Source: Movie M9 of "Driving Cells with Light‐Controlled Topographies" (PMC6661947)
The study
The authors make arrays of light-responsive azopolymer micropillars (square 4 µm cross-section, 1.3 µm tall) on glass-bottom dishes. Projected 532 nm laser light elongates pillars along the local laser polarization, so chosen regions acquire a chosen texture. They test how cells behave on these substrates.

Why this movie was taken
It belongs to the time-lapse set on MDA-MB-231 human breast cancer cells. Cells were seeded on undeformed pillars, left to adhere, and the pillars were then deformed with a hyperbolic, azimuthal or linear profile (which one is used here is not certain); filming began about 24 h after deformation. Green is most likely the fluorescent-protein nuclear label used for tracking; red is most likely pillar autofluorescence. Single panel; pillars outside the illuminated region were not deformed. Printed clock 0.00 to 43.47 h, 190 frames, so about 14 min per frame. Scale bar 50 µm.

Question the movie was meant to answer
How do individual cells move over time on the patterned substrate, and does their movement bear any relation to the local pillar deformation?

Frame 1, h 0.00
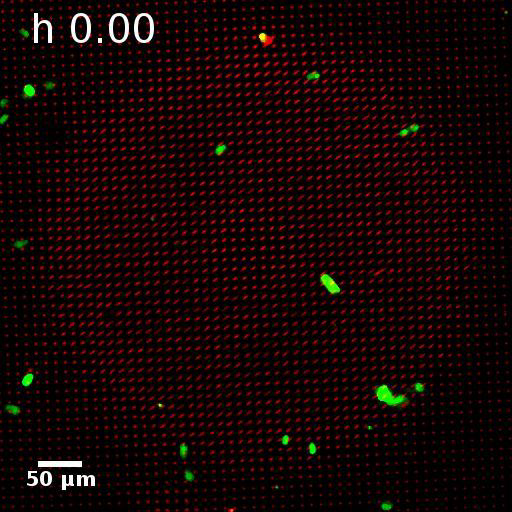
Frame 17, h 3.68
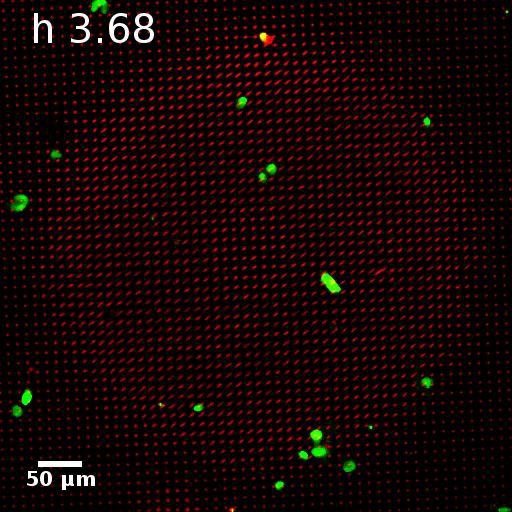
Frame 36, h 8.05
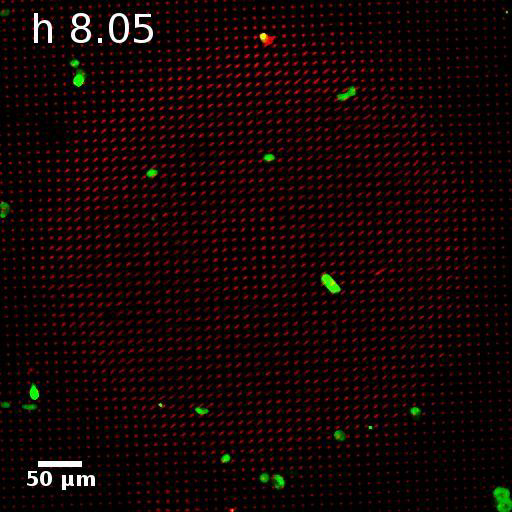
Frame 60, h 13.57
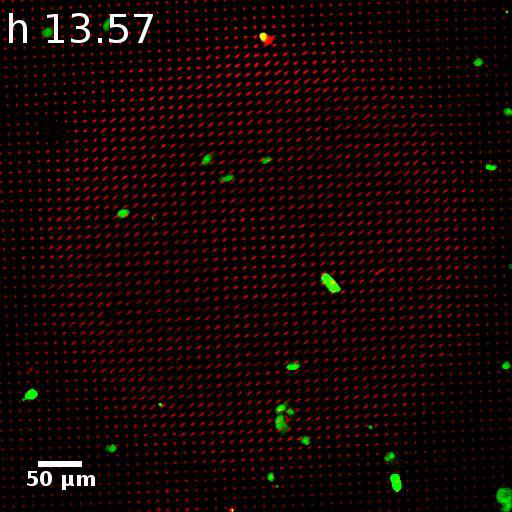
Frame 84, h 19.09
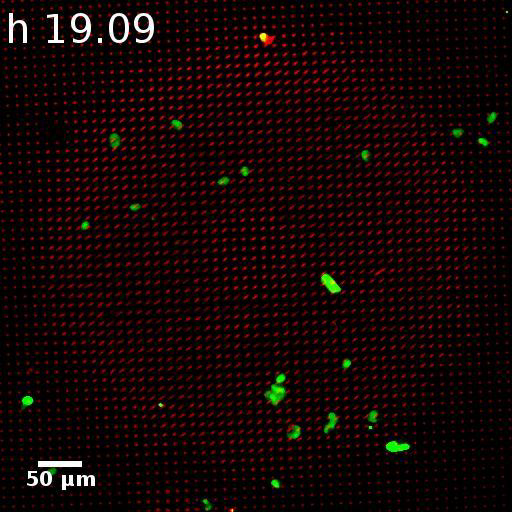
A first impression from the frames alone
A cell-free band persists across the pattern and may be maintained by guidance. Frames: upper and lower cells stay apart for about 36 h, although individual cells cover more than 100 µm in a few hours and numbers rise on both sides. The void seems to tilt in the same sense as the pillars: its edges are lower at the left of the pattern than at the right. Inference: if cells move freely along one axis and poorly across it, a texture could act as a soft lateral barrier that splits a population into lanes without repelling anyone. Alternatives are few founder cells, neighbour attraction, local adsorbed protein, or something released by the central object.

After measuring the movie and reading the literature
Empty strip between guided cells: mostly starting positions
In one film, a strip of patterned surface stays free of cancer cells for about 37 hours, and simulations suggest this is mainly because almost no cells started there, with cell guidance along the stretched pillars possibly slowing the filling.

The decisive experiments are missing: there is one linear field, no replicate, and no undeformed control for these cells. What follows shows the empty strip but not its cause.

The strip is real. Across the first 163 frames, 0 of 1155 nuclear detections in the pattern fall within a band 143 µm wide, and green signal there stays at background while cells elsewhere are bright. The pillars remain visible, so lost focus does not hide cells in that period. Its edges are lower at the left, as the first reader said.

Its history is ordinary. Only 2 of 20 nuclei lay within the pattern in the first frame, and the gap was then far wider. The cumulative band shrank from 218 to 143 µm. Numbers rose on both sides until about 28 h, then fell within the pattern. Cells were less mobile than described: 2 of 83 tracks covered more than 100 µm in three hours.

Cells are guided here. Over three hours their squared spread is five times larger along one axis than across it; off the pattern the ratio is 1.6. The source paper reports this alignment, and slower motion across grooves is known in other cells.

Does guidance keep the strip empty? I released walkers, built from measured displacements, at the real starting positions and scored the widest empty band at any angle. Unguided walkers left a gap this wide in 16 of 250 runs and guided walkers in 37 of 250. Released uniformly, they did so in 0 and 2 of 250, although those fields were also fuller. Starting positions therefore matter most, and guidance widens the typical gap by about a third. With dividing walkers even the guided model produces the gap in a minority of runs, so a further weak cause remains possible.

Several results count against a pattern-made barrier. The strip is widest at 15°, not along the pillars at 37-39°, where it is 41 µm wide, although the migration axis is uncertain (19-42°). A narrower empty band continues into the mostly unstretched margins. Cells near the edge show little consistent drift; one group from two tracks did move away by 47 µm. None of 3 other movies, with 7-23 founders, has a comparable void, but their textures differ too.

I conclude that this is a gap inherited from sparse seeding and probably prolonged by known contact guidance. The paper does not discuss it. A fair test of a soft barrier would need many evenly seeded linear fields and undeformed fields at equal density.

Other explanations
1. Starting positions alone, no role for guidance (about 10%). For: unguided walkers reach the gap in 4-20% of runs depending on division rate (5-10%). Against: guidance is measured; turning real track fragments to random angles puts a median of 36 cell-frames in the void (none in 0.7% of runs), mirroring about the guidance axis 11 (none in 6.3%).
2. True barrier or active avoidance at the edges (about 5%). For: 4 overlapping lower-edge segments from 2 tracks moved 47 µm away from the void in 3 h. Against: the other bins drift by -7.5 to +6.2 µm with SD 9.5-18.6. Too few cells approach the edge for a strong test.
3. Local adhesion difference or release from the central object (about 5%). For: a static object lies in the void and a reduced band runs beyond the pattern. Against: green background is equal in void and lane (2.0 each), which does not measure adhesion. Untested.
4. Focus or display loss hiding cells (<1%): excluded through frame 163.

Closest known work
PMC5618285 (passages opened), nearest: lens epithelial sheets cross 3-10 µm grooves at least six times slower, and the authors call the grooves a barrier to the cells. Same lateral slowing into empty surface; differs in sheet migration, continuous grooves, epithelial cells. What is left as new is only one example with sparse single cancer cells on separate stretched pillars.
PMC6661947 (source, opened): same system and guidance; no void analysis.
PMC3176770 (passages opened): single Schwann cells on microgrooves move faster and more persistently along than across; no empty region studied.
PMC12137650 (passages opened): anisotropic persistent walk model for T cells on curved grooves; same modelling idea, no void question.
PMC5394287 and PMC10709656: seen in search only, not opened.

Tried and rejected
Void edges parallel to the pillars: widest band at 15°, pillars at 37-39°. The track axis is 29° with a track bootstrap of 19-42°, so an offset from the pillar axis is suggestive only.
Guidance fully explains the void: with the void placed in advance, guided walkers still spend a median 9% of in-pattern time in it (isotropic 13%) and avoid it in 4.7% of runs (1.3%). That region was chosen after the fact, so the any-angle gap test replaced it.
Empty circle as evidence: 109 µm is ordinary under both models (P = 0.51-0.74).
Straight-gap comparison with curved-pattern movies: unfair, so circles were used.

